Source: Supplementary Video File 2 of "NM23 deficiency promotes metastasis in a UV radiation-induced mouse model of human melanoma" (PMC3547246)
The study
The authors cross mice lacking one copy of both nm23-m1 and nm23-m2 with mice overexpressing hepatocyte growth factor (HGF+), induce skin melanomas with UV radiation, and test what NM23 dosage does to tumours and to cell lines made from them.

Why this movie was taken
It is one of six scratch assays, apparently one per cell line: three HGF+ lines (A-T1, A-T2, A-T3) and three HGF+ × [m1m2]+/- lines (B-T2, B-T5, B-T6). By file order it is probably A-T2, an HGF+ line with both nm23 copies intact, but no label confirms this. Cells were grown to confluence, kept 24 h without serum, then scratched with a 200 µl pipette tip. Single grey transmitted-light view, no fluorescent marker; the bare band across the field is the scratch. The methods state images every 30 min over 24 h; the file has 48 frames. No clock or scale bar is visible.

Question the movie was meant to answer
How do the cells of this line move into the scratch, as a sheet or singly, how fast, and how much of it is filled over the filming period?

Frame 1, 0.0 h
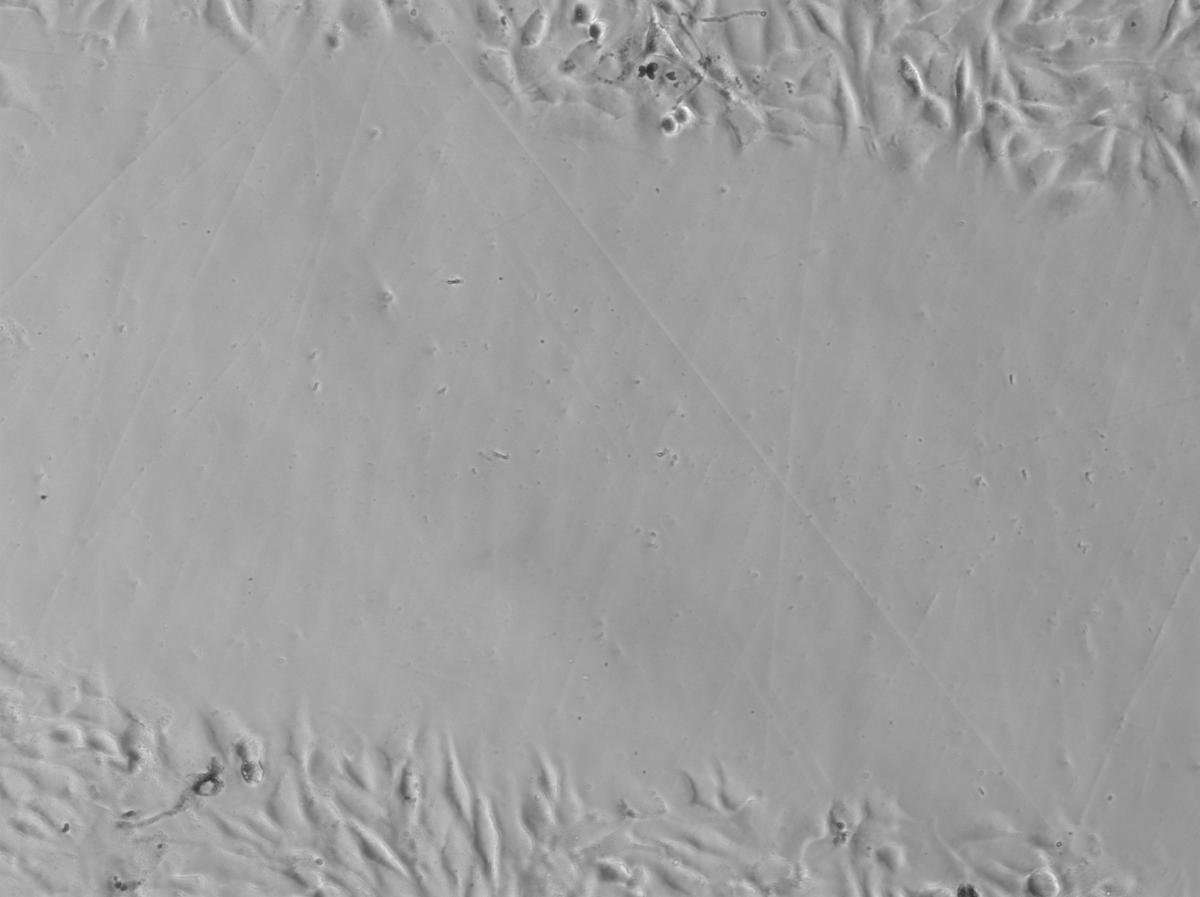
These are mouse melanoma cells, probably line A-T2, which carries the HGF transgene and both nm23 copies. HGF activates the Met receptor, which in many cell types drives actin-rich protrusion, turnover of matrix adhesions and loosening of cell-cell contacts ("scattering"). NM23 proteins are known as metastasis suppressors that restrain motility in several tumour lines, so this line would serve as the full-dosage comparison. The scratch removes neighbours from one side of the edge cells, freeing them to extend lamellipodia, polarise and crawl. Serum withdrawal before wounding should limit division, so that early filling reflects mainly migration, though it need not stop division altogether.

At the start the wound is open and essentially cell-free across most of the field, with two facing monolayers still dense behind their margins. The cells are spindle-shaped to polygonal and overlap closely, without the smooth, continuous border of a tight epithelium, so their cohesion is probably weak. Along the lower margin many already point tapered ends into the gap, which could be early polarisation or simply their prior alignment; a single frame cannot tell. A few rounded, refractile or dark, shrivelled cells near the edges are probably damaged or dying, perhaps from the scratch or starvation.

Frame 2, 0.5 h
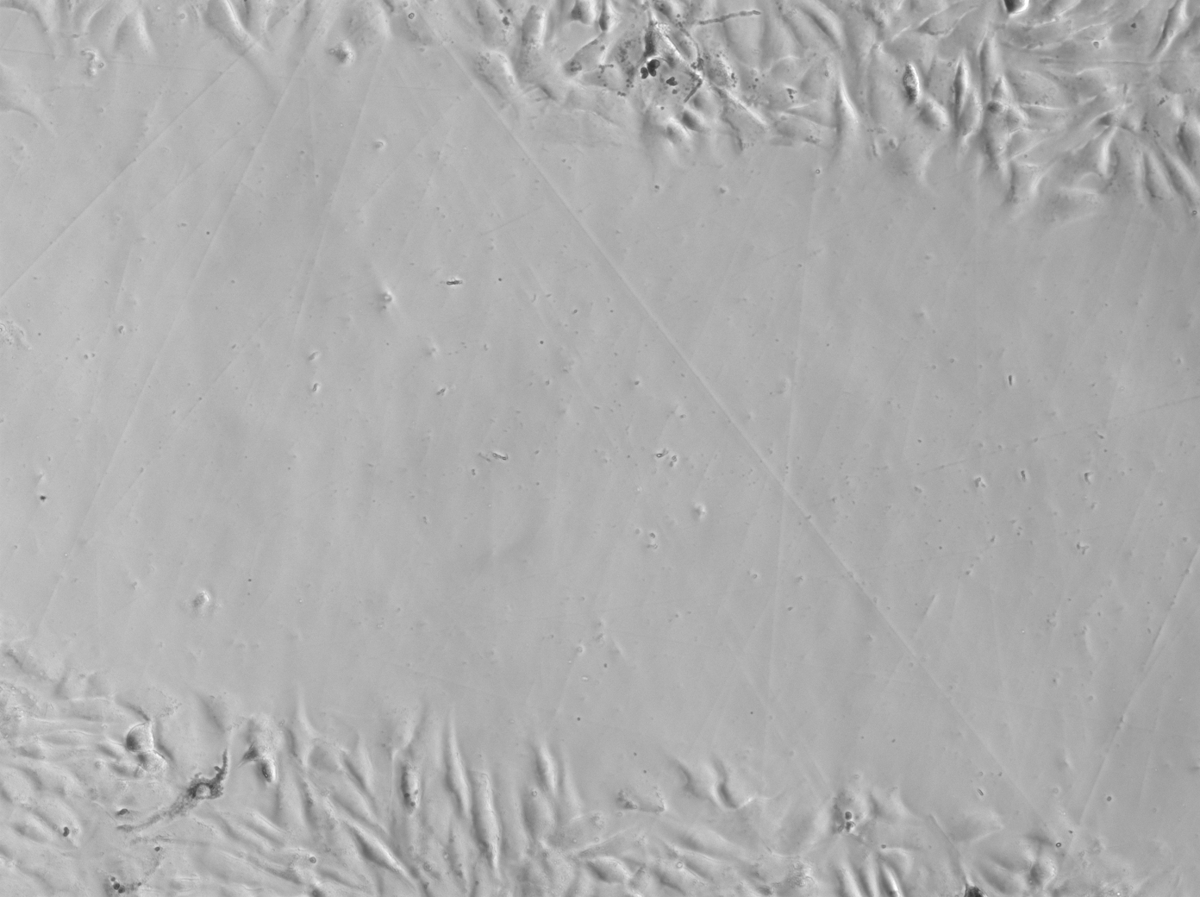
The edge cells are starting to respond, but so far they are reshaping more than travelling: both margins stay almost where they were and the gap is still cell-free. Along the upper margin, near the dark debris, cells have pushed a thin, flat sheet of cytoplasm a short way onto bare substrate, which looks like an early lamellipodium. The paired refractile round cells there have lost their bright outline and now look flatter, so they may be respreading after the scratch. That would weaken my earlier reading of them as damaged or dying, although they could instead have shifted or detached.

On the lower margin, several spindle cells keep their tips pointed into the gap, and neighbouring ones change shape independently, with no shared forward step. This probably reflects local, Rac-driven actin protrusion at newly freed edges, before adhesions mature enough to pull cell bodies forward. One interval cannot yet distinguish sheet from single-cell movement.

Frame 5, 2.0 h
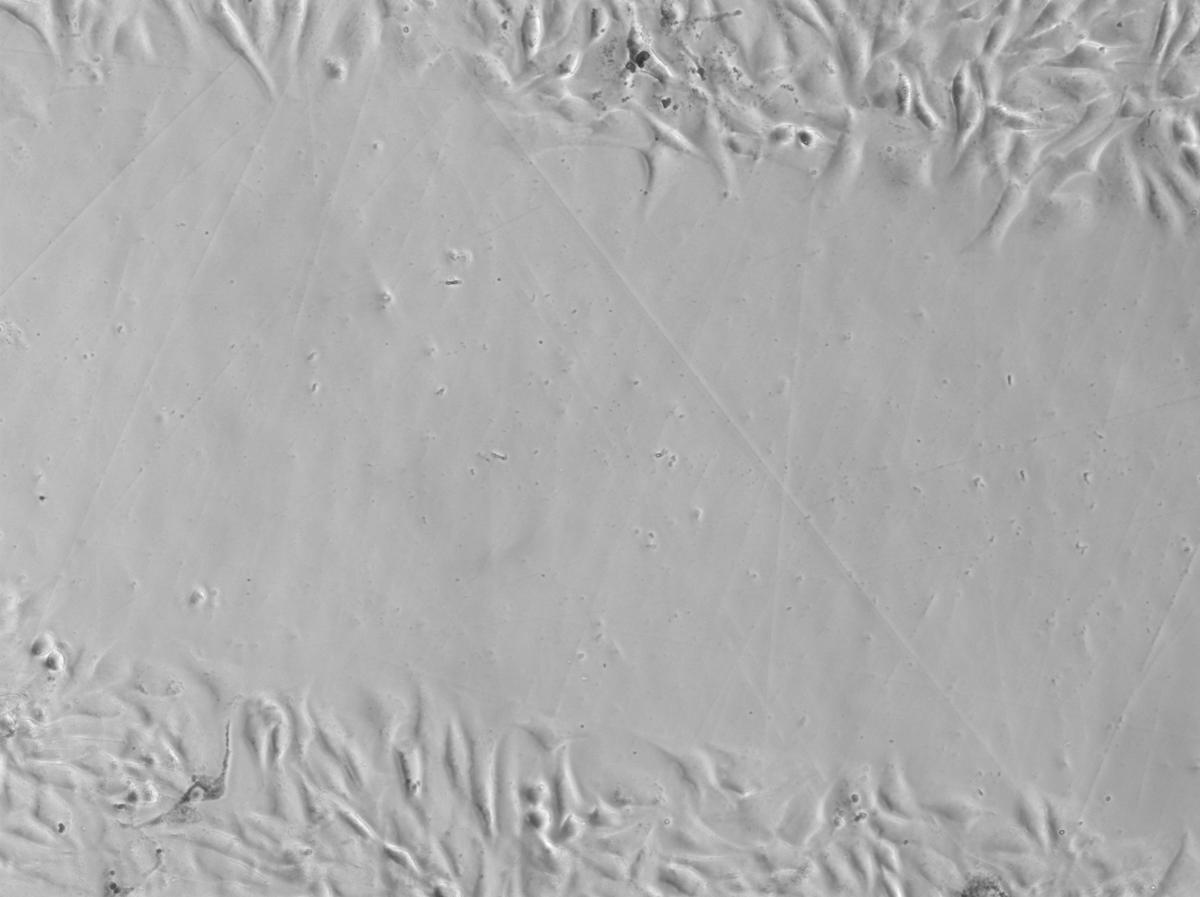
Edge cells are moving from reshaping to traction, and they do so unevenly and individually. Beside the debris on the upper margin, one cell has driven a tapered process into the gap, while the thin lamella next to it keeps a smooth, concave edge. That shape suggests actomyosin tension between adhesions. Farther along, a spindle cell reaches out ahead of its neighbours. Most of the lower margin only ruffles and extends thin veils, so the gap is barely narrower, and cells still touch neighbours behind them.

The monolayer is also dividing. On both sides of the wound, single cells round up and a bright pair takes their place within about half an hour, as expected for mitosis, although chromosomes cannot be seen. Serum withdrawal has therefore not stopped the cycle; autocrine HGF-Met signalling may help sustain it. This revises my earlier reading: the paired round cells that flattened at 0.5 h may have been daughters respreading after division.

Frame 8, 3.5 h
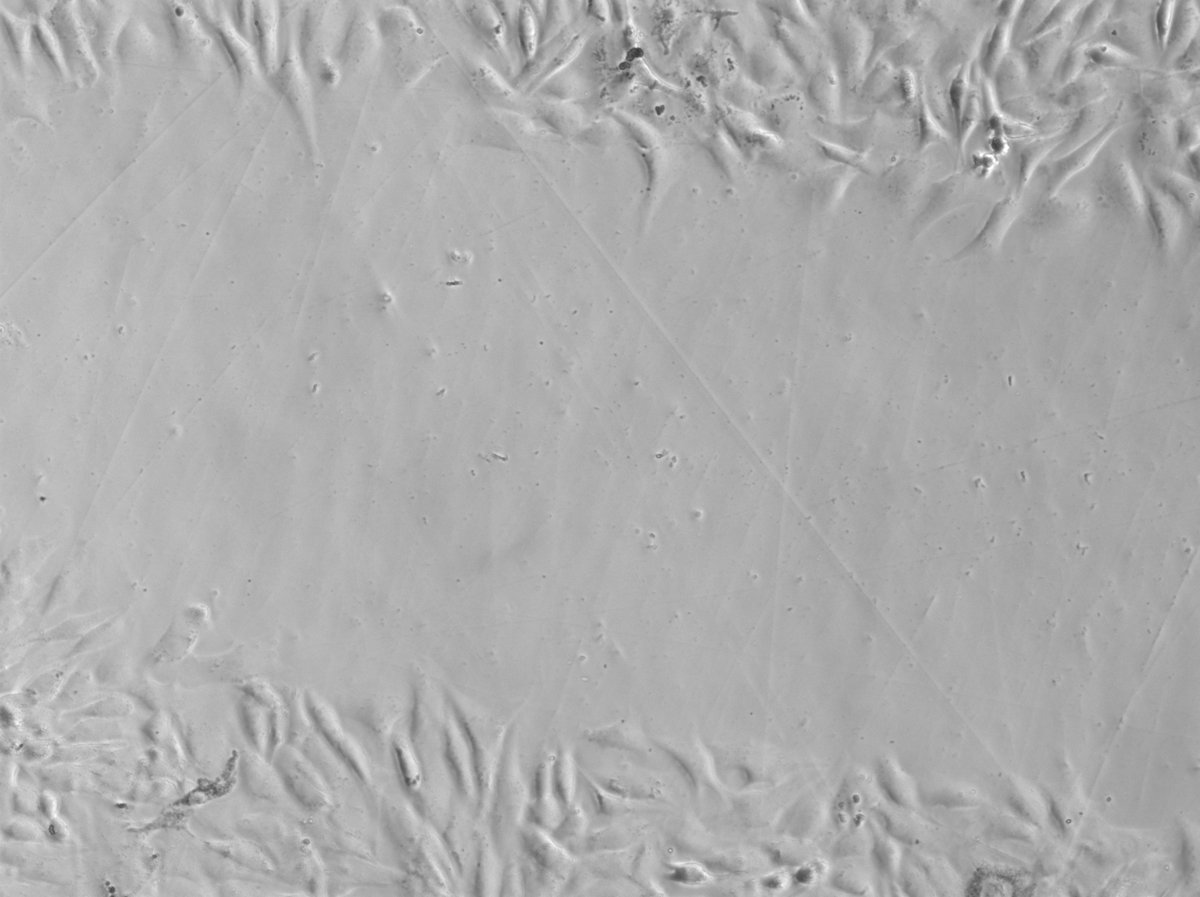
Some edge cells are now bringing their bodies forward behind their protrusions, still each at its own pace. Beside the debris on the upper margin, the cell that had sent out a thin process now has a thicker, curved body leading into it, consistent with actomyosin contraction pulling the cell forward on new adhesions. Farther along that margin, another spindle cell extends a long taper into the gap. On the opposite side, spindle cells fan out from a dense cluster, and one granular neighbour advances to a small particle. The particle first shifted toward the margin, so an unseen thin lamella may have tugged it. Most of the wound remains bare.

Division continues: one upper-margin cell rounds, becomes a pair and flattens within about an hour, and earlier pairs have respread, strengthening the mitosis reading. Another bright, lobed cluster near the upper edge could be dividing or blebbing as it dies.

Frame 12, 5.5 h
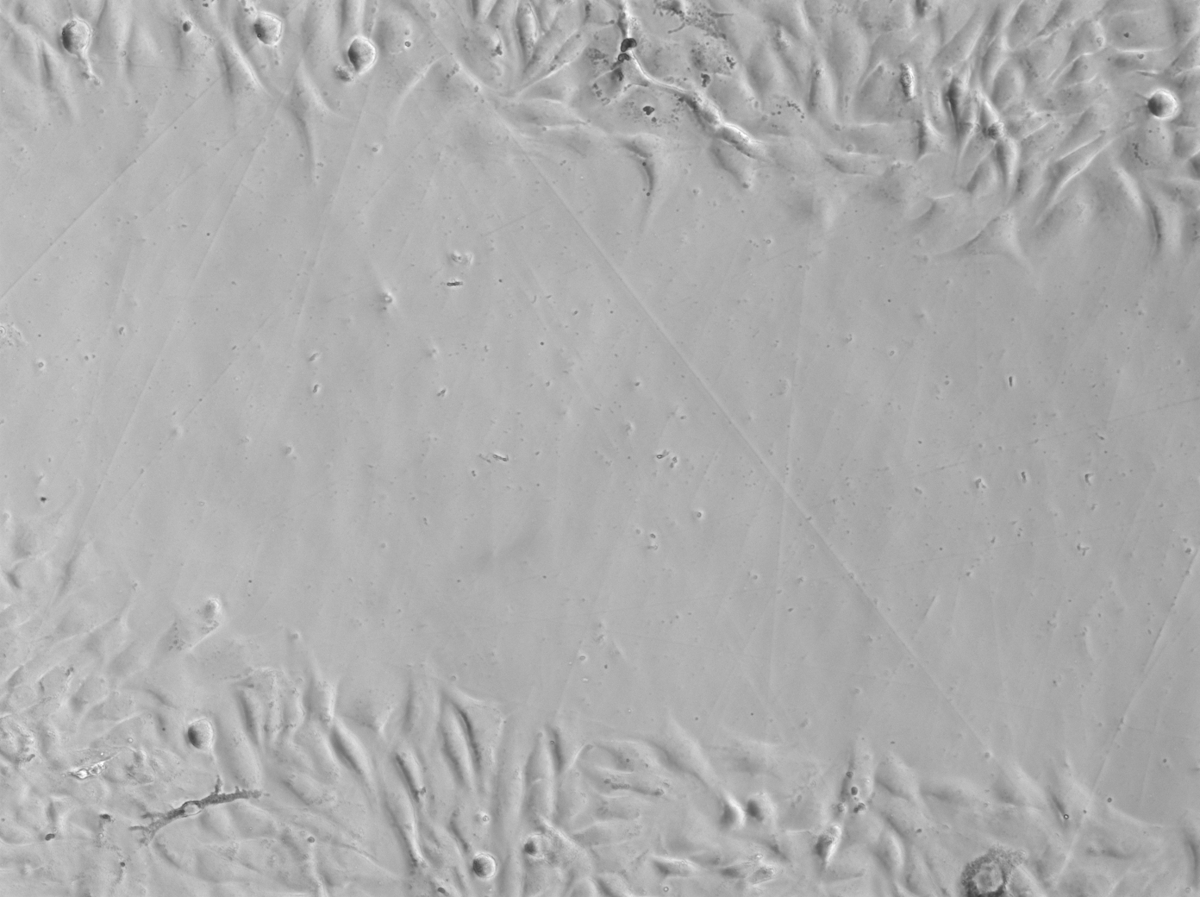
Both margins are still advancing, through small gains spread along the front rather than through any one leader. The gap was about 10% narrower than at the start at 3.5 h and is about 15% narrower now, so migration has not stalled even though the most conspicuous edge cells gain little. Beside the debris, the curved cell broadens while its tip stays put. Farther along, a leading spindle becomes triangular and sends a process in a new direction, so its polarity is not yet fixed. The granular cell opposite barely advances. The far end of that margin gains most, and no smooth-edged sheet forms.

In the last half hour, several cells on both sides rounded up, some still tethered by thin tails. This is probably mitotic entry, with focal adhesions dismantled and the cortex stiffened, but loss of adhesion would look similar until daughters appear. The bright lobed cluster at the upper margin has given way to flatter cells, making death less likely there. Within the lower monolayer, another cell blebbed and left a shrunken refractile remnant, probably dying.

The dark branched body there swings and grows a spur, and a beaded cord lengthens from the upper debris. I may have wrongly called such forms dying: some could be live dendritic cells, or remnants pulled by neighbours.

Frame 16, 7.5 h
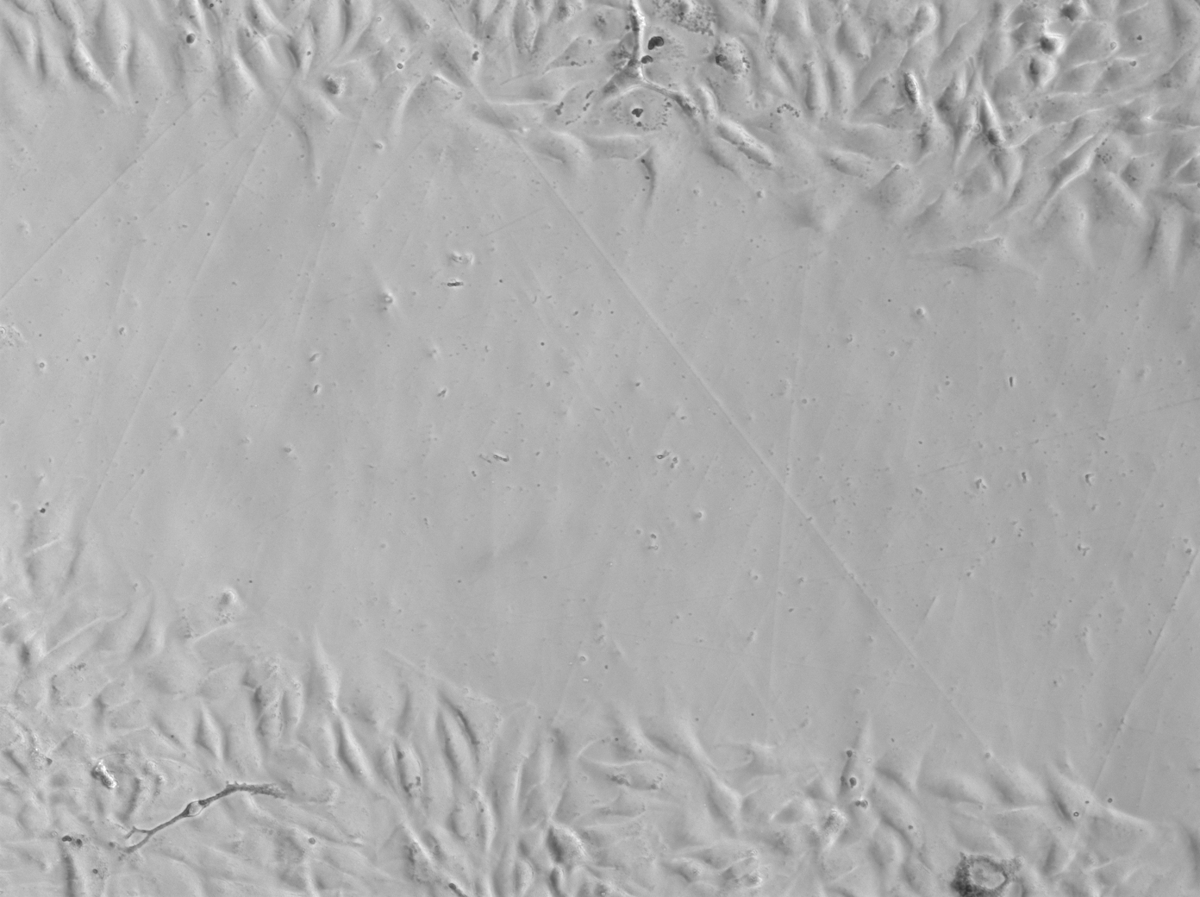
The front has slowed: the gap narrows by only another 2-3% of its starting width in two hours, while cells on both sides keep dividing. The cells that rounded at 5.5 h were mostly entering mitosis: one behind the lower margin and one behind the upper margin split into pairs by 6.0 h, and their products had flattened by 6.5 h, so adhesion loss is now unlikely for these. New cells round on both sides afterwards, so cells starved before the scratch are still cycling.

Movement at the front is individual. On the lower margin, several spindle cells lengthen tapers into the gap, and the granular cell carries its particle slightly forward. Opposite, the triangular leader has stretched along the wound edge rather than across it, while the curved cell beside the debris thins without gaining ground. Protrusion is active but poorly directed, probably because front-rear polarity is unstable, and the wound stays wide open.

The upper beaded cord has shortened and forked, while the dark branched body lengthens, curves and loses its spur. Such remodelling favours live dendritic cells, perhaps pigmented, although pulling by neighbours remains possible. Deep in the lower monolayer, another cell is packed with dark granules around a clear, probably nuclear area, as a heavily pigmented melanoma cell or a pigment-laden macrophage would be; melanomas in HGF mice often contain heavily pigmented epithelioid and dendritic cells (PMC5578037).

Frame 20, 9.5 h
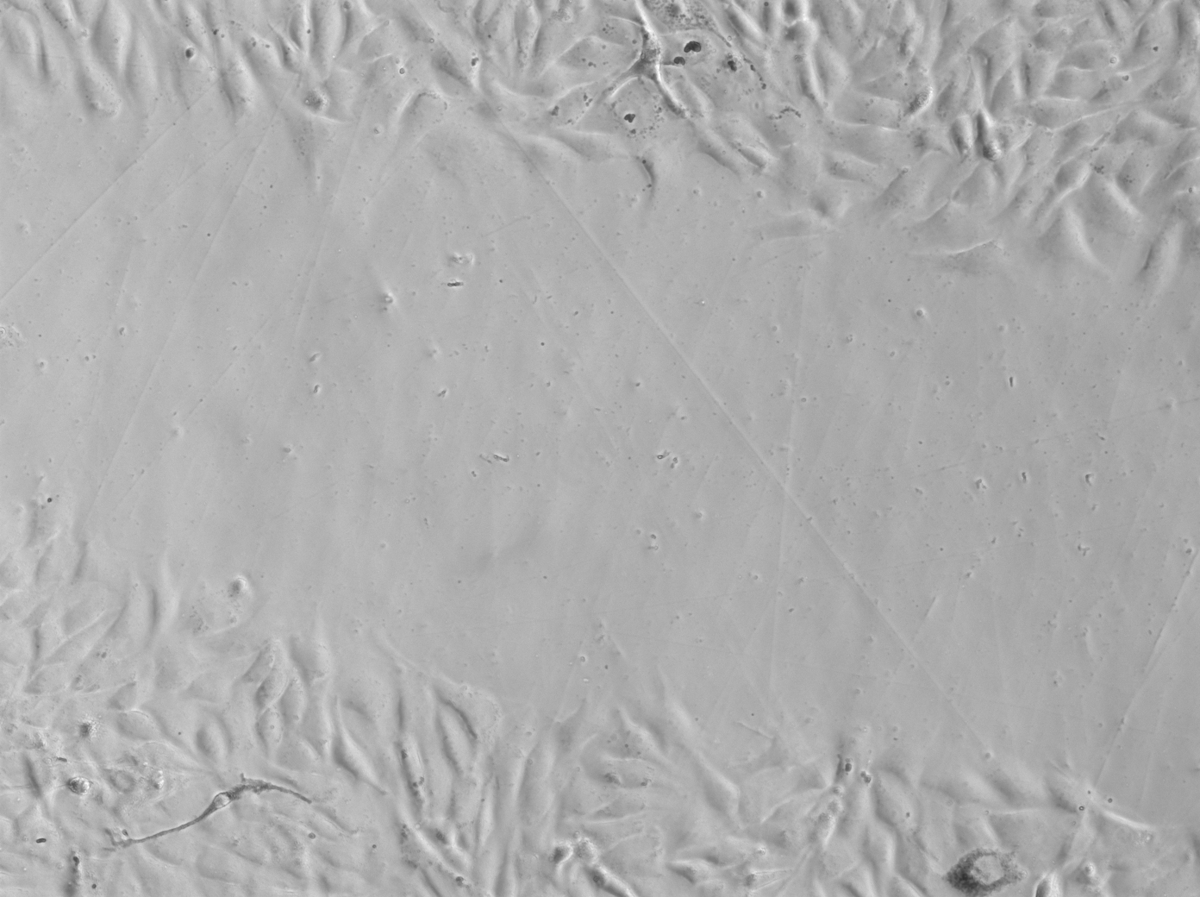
Division at the wound front is interrupting migration there. On the upper margin, a flat leading-edge cell draws in by 8.0 h, becomes a bright pair by 8.5 h and flattens within another half hour. Mitotic rounding probably dismantled its adhesions and polarity. By 9.5 h a likely daughter extends a thin process, but mostly along the margin, so renewed spreading has not yet become forward travel. A second pair forms deeper in the same monolayer and elongates as it respreads.

Non-dividing edge cells still advance singly and slightly. Nearby spindle cells push broad, thin fronts a little farther, and the granular cell opposite inches forward with its particle. The triangular leader keeps remodelling in place, while the curved cell beside the debris shortens. The wound remains largely open.

The dark branched cell's swelling shifts along its long process, with the leading end extending and the rear fork resolving. This favours a live dendritic cell moving its body, though passive pulling remains possible.

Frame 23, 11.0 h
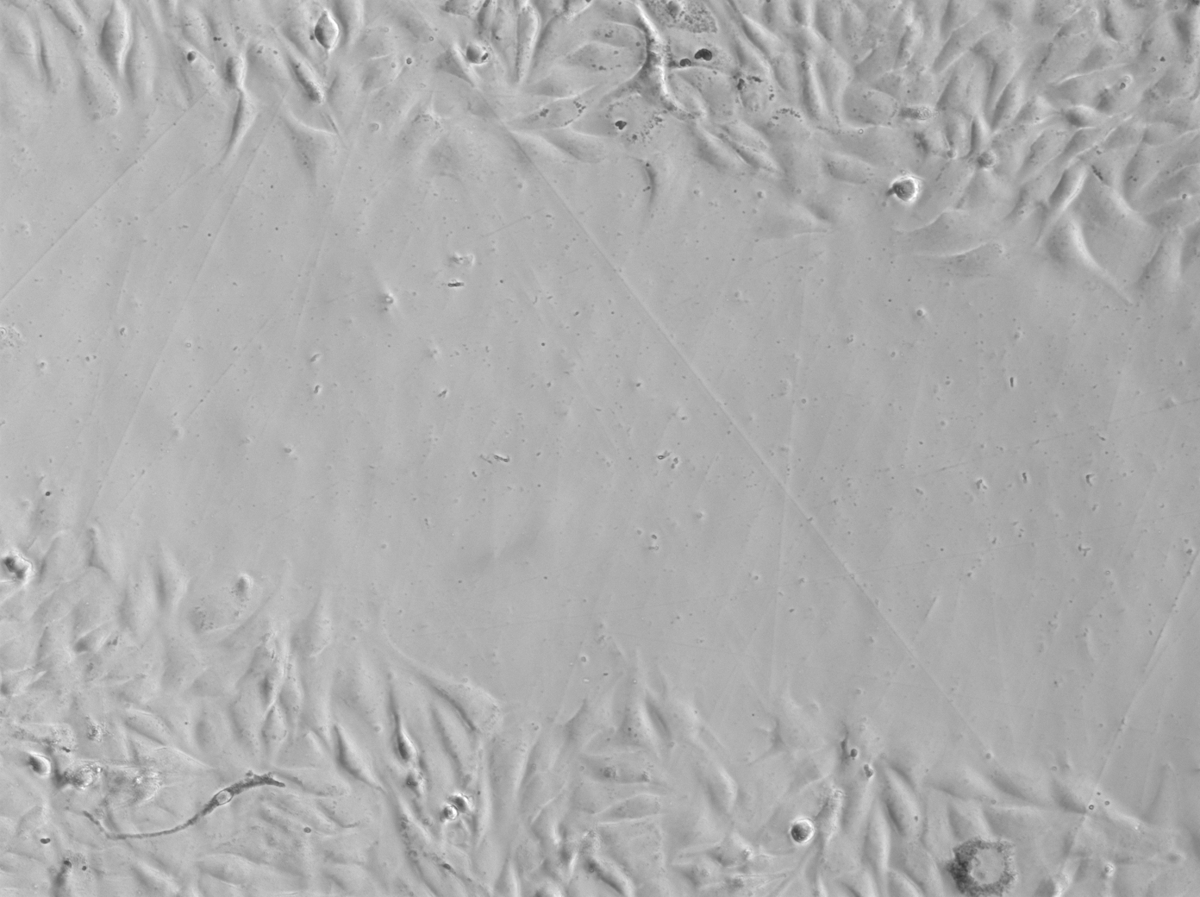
Division dominates this interval, and it can feed cells into the wound as well as interrupt migration. At the upper margin one cell is round at 10.0 h and replaced by two tapered cells in line at 10.5 h. By 11.0 h the front one points a longer process into the gap. This probable daughter seems to have respread toward free substrate, unlike the 9.5 h one, which turned along the margin.

Other cells divide on both sides. Behind the lower margin, a cell round at 10.5 h becomes an elongated pair by 11.0 h, while another stays round over the same half hour. A new round cell at the upper edge is probably entering mitosis.

Migration remains individual and small: one upper-edge cell sharpens a long taper into the gap, but the granular cell opposite stalls and the wound stays wide open.

The dark branched cell retracts its front tip while its swelling stays put, so my earlier suggestion of body movement is weakened; active remodelling still fits.

